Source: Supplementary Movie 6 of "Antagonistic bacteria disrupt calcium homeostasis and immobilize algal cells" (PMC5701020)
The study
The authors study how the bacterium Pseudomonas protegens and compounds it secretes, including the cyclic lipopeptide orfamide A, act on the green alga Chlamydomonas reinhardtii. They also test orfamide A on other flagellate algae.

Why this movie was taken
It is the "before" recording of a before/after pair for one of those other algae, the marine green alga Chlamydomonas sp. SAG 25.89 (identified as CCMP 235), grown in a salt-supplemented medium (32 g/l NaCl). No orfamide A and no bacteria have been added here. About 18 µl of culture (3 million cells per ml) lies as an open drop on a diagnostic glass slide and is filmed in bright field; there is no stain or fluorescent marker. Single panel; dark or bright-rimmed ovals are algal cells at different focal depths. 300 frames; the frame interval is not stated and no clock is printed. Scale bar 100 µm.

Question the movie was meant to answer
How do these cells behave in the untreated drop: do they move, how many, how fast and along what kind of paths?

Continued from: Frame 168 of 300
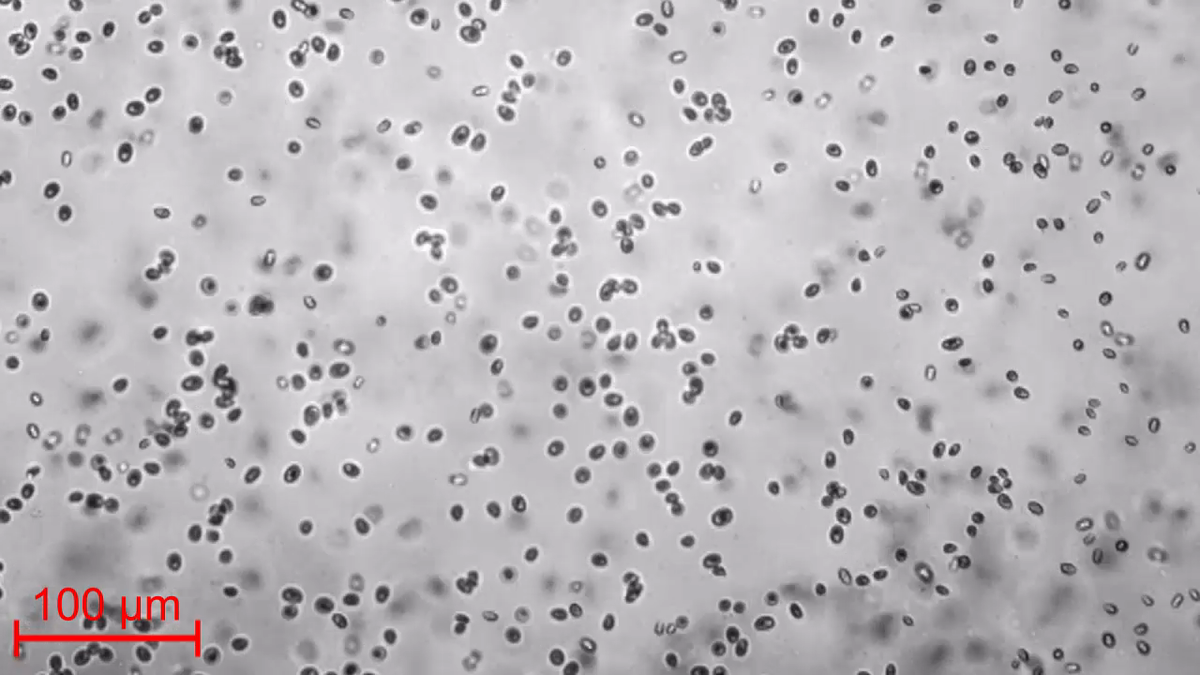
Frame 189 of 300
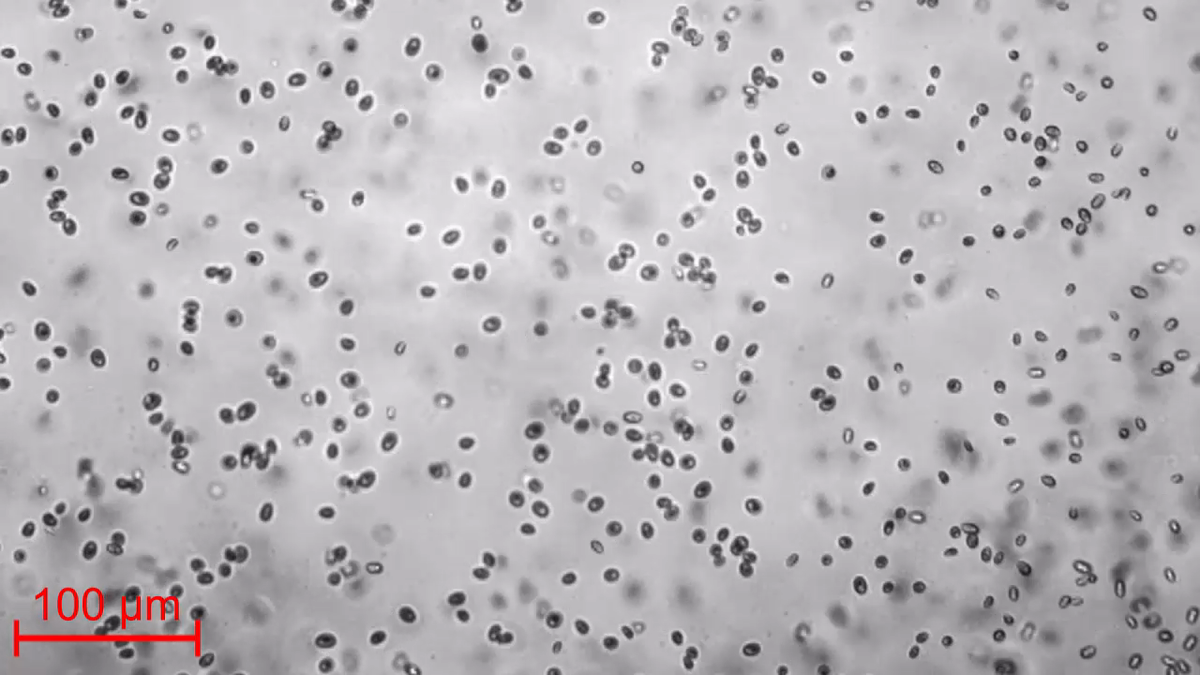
Drift carries some of the dark algae while most others still propel themselves. Right of centre, three intact-looking cells almost keep their spacing as they travel about 50 µm over 21 frames, roughly 2.4 µm per frame, toward the lower right. A fourth, far from them, keeps nearly the same heading and pace, as does a round, bright-centred cell that may be seen end-on. Independent swimmers would hardly match so closely, so the medium probably carries these cells, with flagella absent, resting or beating too weakly to matter.

A blurred pair at another depth goes faster, about 3.3 µm per frame, and more sideways, which fits shear within the drop. Flow alone can therefore reach about 3 µm per frame, so my inference that groups moving at that pace contained beating members is weak.

The carried cells are a minority: only about a fifth of sharp dark cells stay within 1.5 µm per frame of the common drift, and nearly two thirds depart from it by more than 2.7. The departures point in different directions even between neighbours, which shear cannot explain. They come from straight runs at 5–10 µm per frame and from cells circling in tight, mostly clockwise loops, whose slow net travel resembles drift. One dark cell stays almost in place while neighbours drift past, perhaps held to the glass or swimming slowly upstream.

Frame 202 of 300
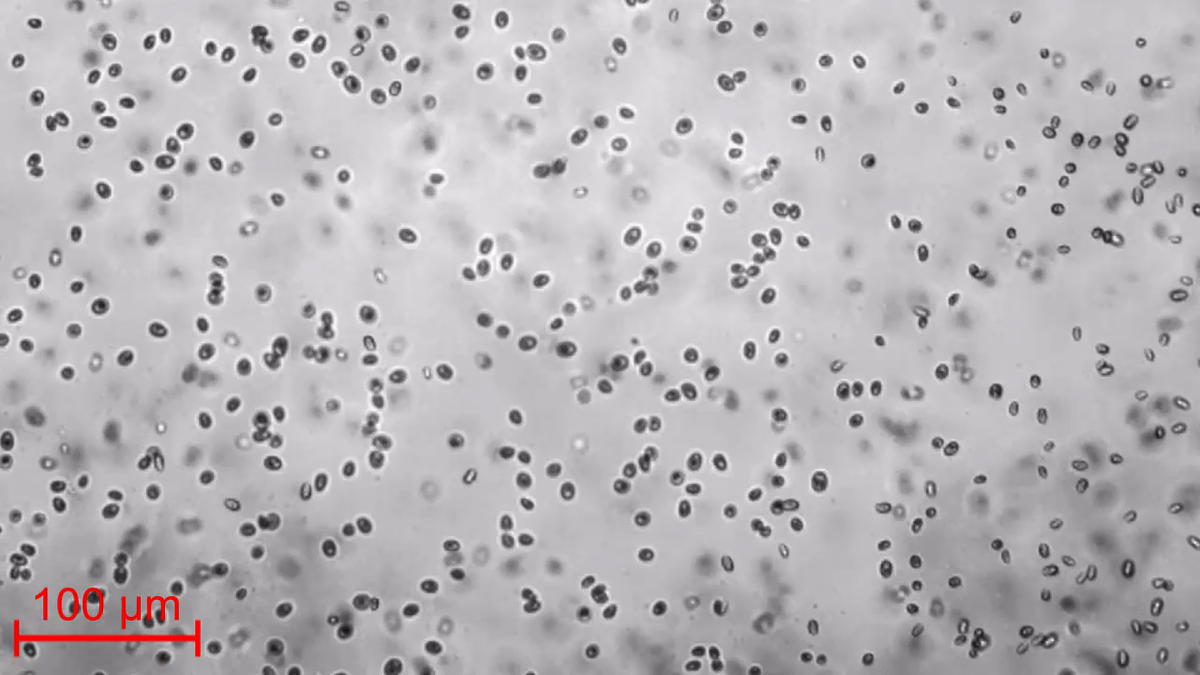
The algae remain mostly motile, and three behaviours now stand side by side: carried groups, circling cells and straight runners. Right of centre, a dark trio stays together for 13 frames while moving about 48 µm toward the upper right. Several nearby single cells and a defocused pale ring head broadly the same way at roughly 1.5–3 µm per frame, and the typical drift is about 1.8. The trio's pace of nearly 4 exceeds this, so its members may still beat weakly, although local shear could contribute. The drift was toward the lower right before, so the flow or stage has shifted again.

Through them, one pale oval runs nearly straight toward the right for about 125 µm in 11 frames, roughly 11 µm per frame. Another travels toward the lower edge, against the drift, at about 6.5 µm per frame until frame 195. Only sustained flagellar propulsion readily explains these paths.

The runners are not all pale, and dark cells are not mainly passengers. Many dark cells curl into tight, clockwise loops about one body length across, which keeps their net travel small. After drift is removed, well over half of sharp dark cells move more than 2.7 µm per frame. Only about a fifth stay within 1.5.

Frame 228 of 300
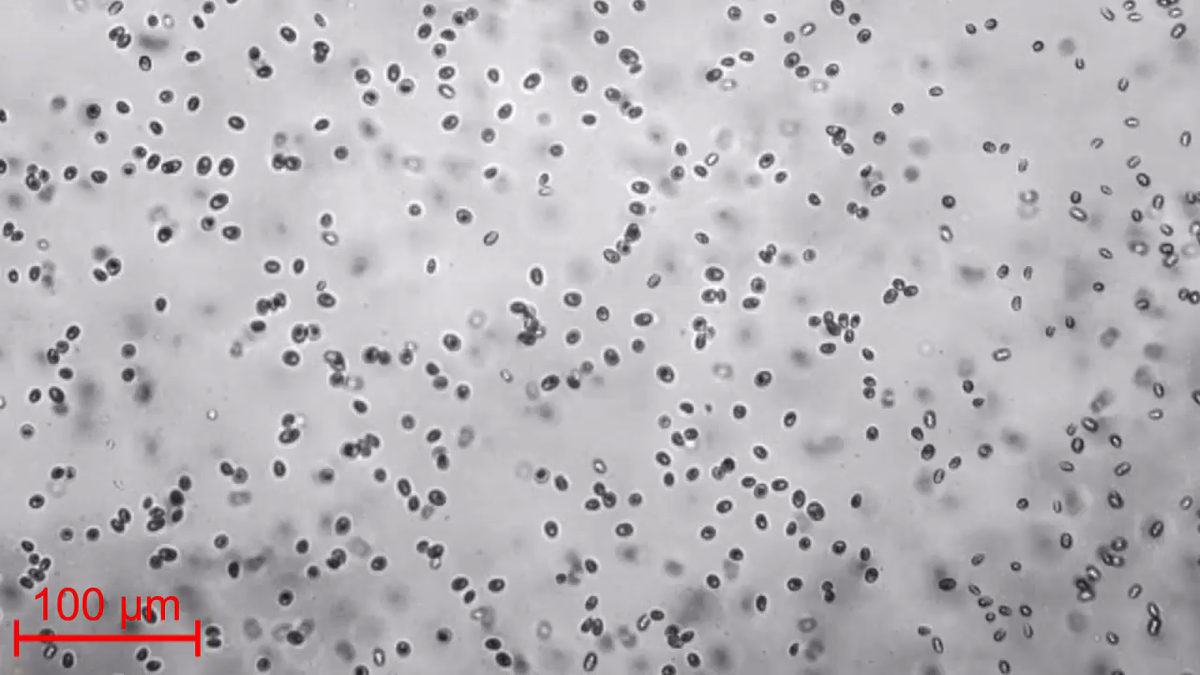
The algae keep swimming as mostly separate cells, but one group holds together longer than chance crossings easily explain. Just right of centre, an attached trio meets a neighbouring group of about four around frames 207–210, and by frame 211 they form a rosette of about seven, with other cells beside it. The same cells can be followed from frame to frame as they slide around one another until about frame 224, and by frame 228 the rosette has opened into a loose arc. It was assembled from two groups, and its members look as large as nearby singles, so fresh daughters of one division are unlikely. Weak, reversible contact, perhaps through flagella or shared mucilage, fits better.

The rosette travels toward the lower right at about 2 µm per frame, within the range flow alone can produce, so it need not be swimming. Nearby dark cells move unequally: a close pair goes right at roughly 3 µm per frame, while a large single cell creeps toward the lower edge at about 1. Shear between depths or weak beating could both cause this.

Beyond the group, many cells run nearly straight at about 6–10 µm per frame and many others circle tightly, mostly clockwise, so propulsion is plainly sustained. Numbers stay similar, with no general settling.

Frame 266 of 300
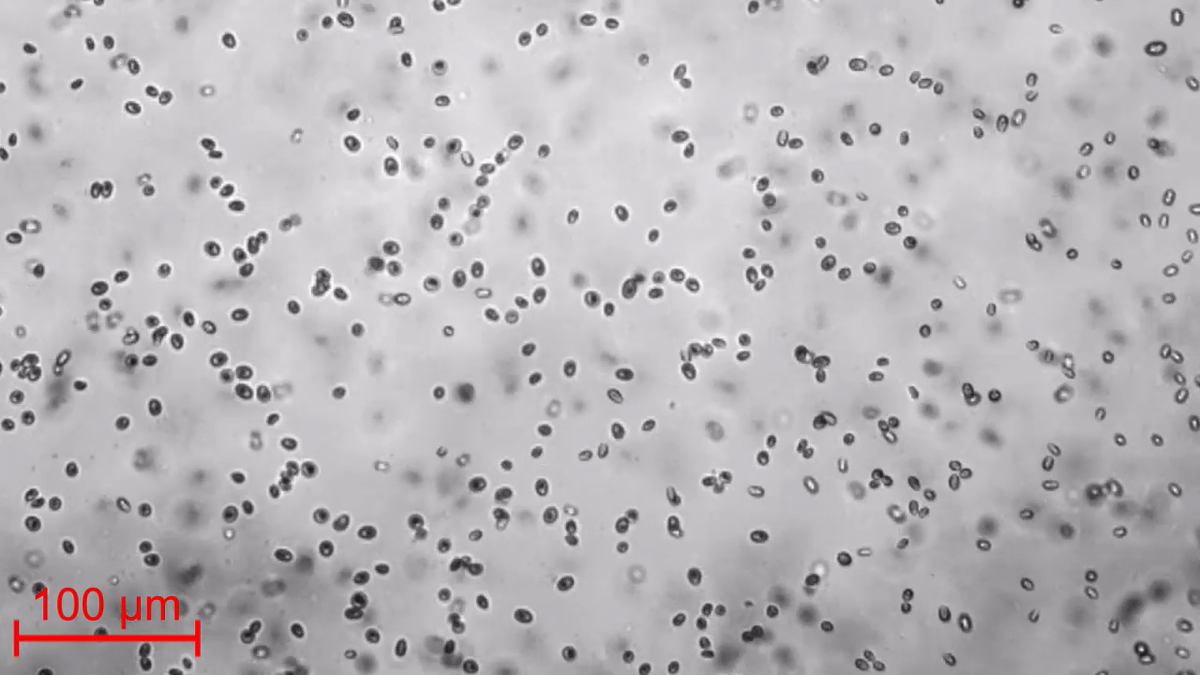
A weak flow still carries part of the dark algae, and one trio now gives the strongest evidence here for lasting contact. Right of centre, these three cells stay in a compact triangle for all 38 frames while travelling roughly 105 µm, about 2.8 µm per frame, mostly toward the lower edge. A second small group, perhaps left over from the loosened rosette, follows nearly the same path from frame 234. The field's typical drift has nearly the same direction and pace, about 2.6 µm per frame, so the medium probably carries both groups, even if some flagella beat weakly.

Other neighbours of the trio regroup, so brief crossings do not explain every cluster. The trio's cells meet near one point and only slowly change their mutual angles, so they may adhere through mucilage or flagella, or be siblings not yet separated.

Elsewhere swimming goes on. Single cells run nearly straight at about 5–10 µm per frame, and others complete loop after loop, mostly clockwise and about a body length wide, while the loops are carried along by the flow. Similar numbers remain in view at mixed depths, with no general settling or clumping.

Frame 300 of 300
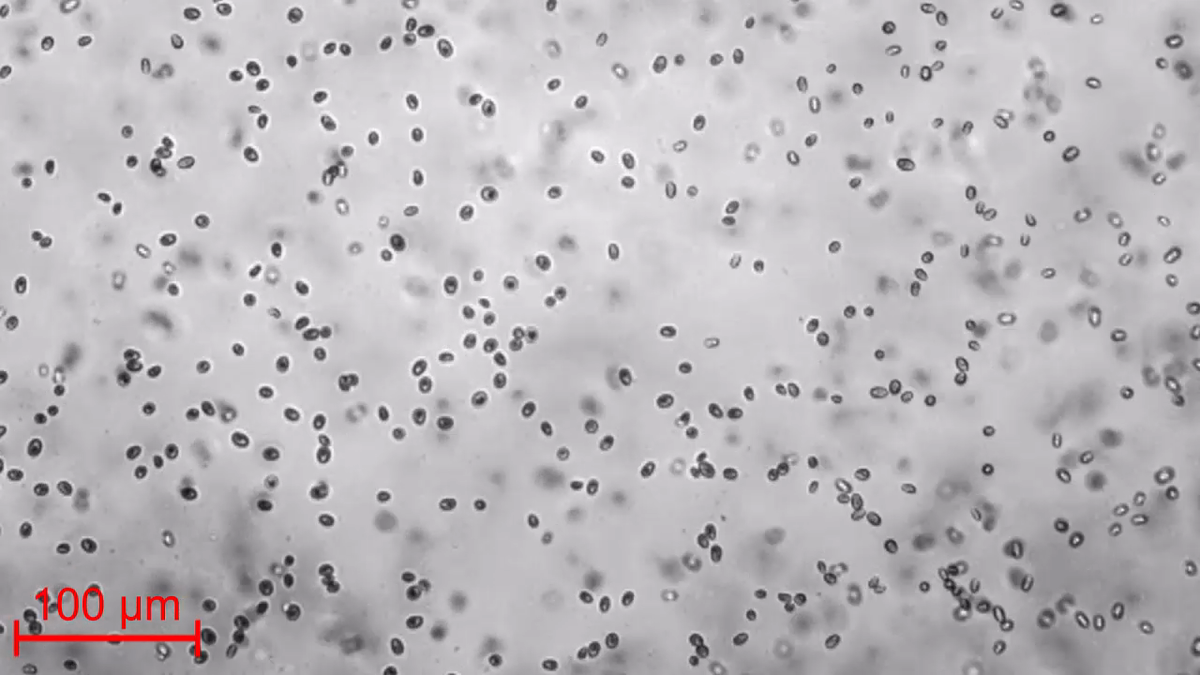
At the close, a weak, unsteady flow still carries some of the algae while most keep swimming. Right of centre, three dark cells with persistently round outlines travel almost in parallel, about 75–90 µm toward the lower right, averaging 2.2–2.6 µm per frame. They quicken together around frames 272–277, slow until about 294, then quicken again, a rhythm the whole field's drift shares. Their outlines suggest an end-on orientation, unlike cells swimming lengthwise in the plane. The trio keeps pace, so its cells may adhere without propelling themselves; it is still joined well past frame 290. Its members now look bright-centred, as do many neighbours, so that look reflects depth of focus rather than a separate kind of cell. A defocused pale ring moves faster and more sideways, fitting shear between depths. Toward the lower right, small groups meet in a loose chain of about eight to ten cells.

The untreated baseline is therefore mostly motile to the end. More than 60% of sharp dark cells depart from the drift by over 2.7 µm per frame. Some run nearly straight at 5–11 µm per frame, and others circle: one cell completes between six and seven clockwise loops in the last 25 frames. Numbers stay within about a tenth of earlier counts, without general settling, but true speed remains unknown.

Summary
*Chlamydomonas* sp. cells probably swim by beating two anterior flagella, which this bright-field movie does not resolve. In *C. reinhardtii*, dynein-driven strokes propel the cell, calcium adjusts the beat, and the cell rolls once or twice a second along a helix (PMC7617974). Here, about 500 apparently intact algae stay suspended from frame 1 to 300, and most keep swimming throughout. Many dark cells curl into tight loops about 10 µm across, some seven frames per loop, nine in ten of them clockwise as displayed. Others, dark or bright-centred, run nearly straight at 5–11 µm per frame.

A weak flow whose direction and pace change carries everything at roughly 1–3 µm per frame, and a minority of dark cells simply follow it (frames 58, 189, 300). A circling cell also makes little headway, so over many frames it can pass for a drifter. Most groups form and disperse, but four joined cells (40 to about 74), a rosette (211–224) and a trio (228 to past 290) show lasting contact. General arrest, settling or clumping never appears.

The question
Yes, untreated cells move. After subtracting drift, well over half of the sharp dark cells, about 60–65%, move more than 2.7 µm per frame in every part of the movie, while only 20–25% stay within 1.5. The first figure may be somewhat high, because touching or defocusing cells can be lost. In the paired recording after orfamide A, more than 90% of cells stay that close to the drift, so the measure does recognise non-swimmers.

Straight runs have a median of about 7 µm per frame, and headings spread almost evenly. Circling cells follow their loops at about 4–5 µm per frame. Speed in µm/s cannot be given, because the frame interval is not stated and every third step is about half as long as the others. A comparison with orfamide A should subtract drift and measure path length, since net displacement would miss circling cells.

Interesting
1. Clockwise circling is the commonest path among well-followed moving dark cells. It might come from swimming close to the glass or the air surface, as known for *E. coli* near surfaces (PMC4438609), from helices seen end-on, or from unequal flagella. If the file ran at about 15 frames per second, which is only a guess, loops would take about half a second, near the roll rate of *C. reinhardtii*. Confidence in the circling is high; in its cause, low. Imaging through depth, with a known frame rate and flagella resolved, would separate these.

2. Bright-centred ovals become about three times as common on the right side late in the movie, but total counts there hardly change. The trio itself turns from dark to bright-centred. A shift of focus or depth therefore explains this better than accumulation by phototaxis or two kinds of cell. Confidence is moderate. Counting through depth under uniform and directional light would test it.

3. The four-cell group, rosette and trio suggest weak, reversible adhesion through flagella or mucilage, or siblings not yet separated. The rosette formed by two groups merging, which speaks against one division. Lasting association is fairly certain; its cause is not. High-speed imaging, mucilage staining, and comparing deflagellated cells or single mating types would test the alternatives.

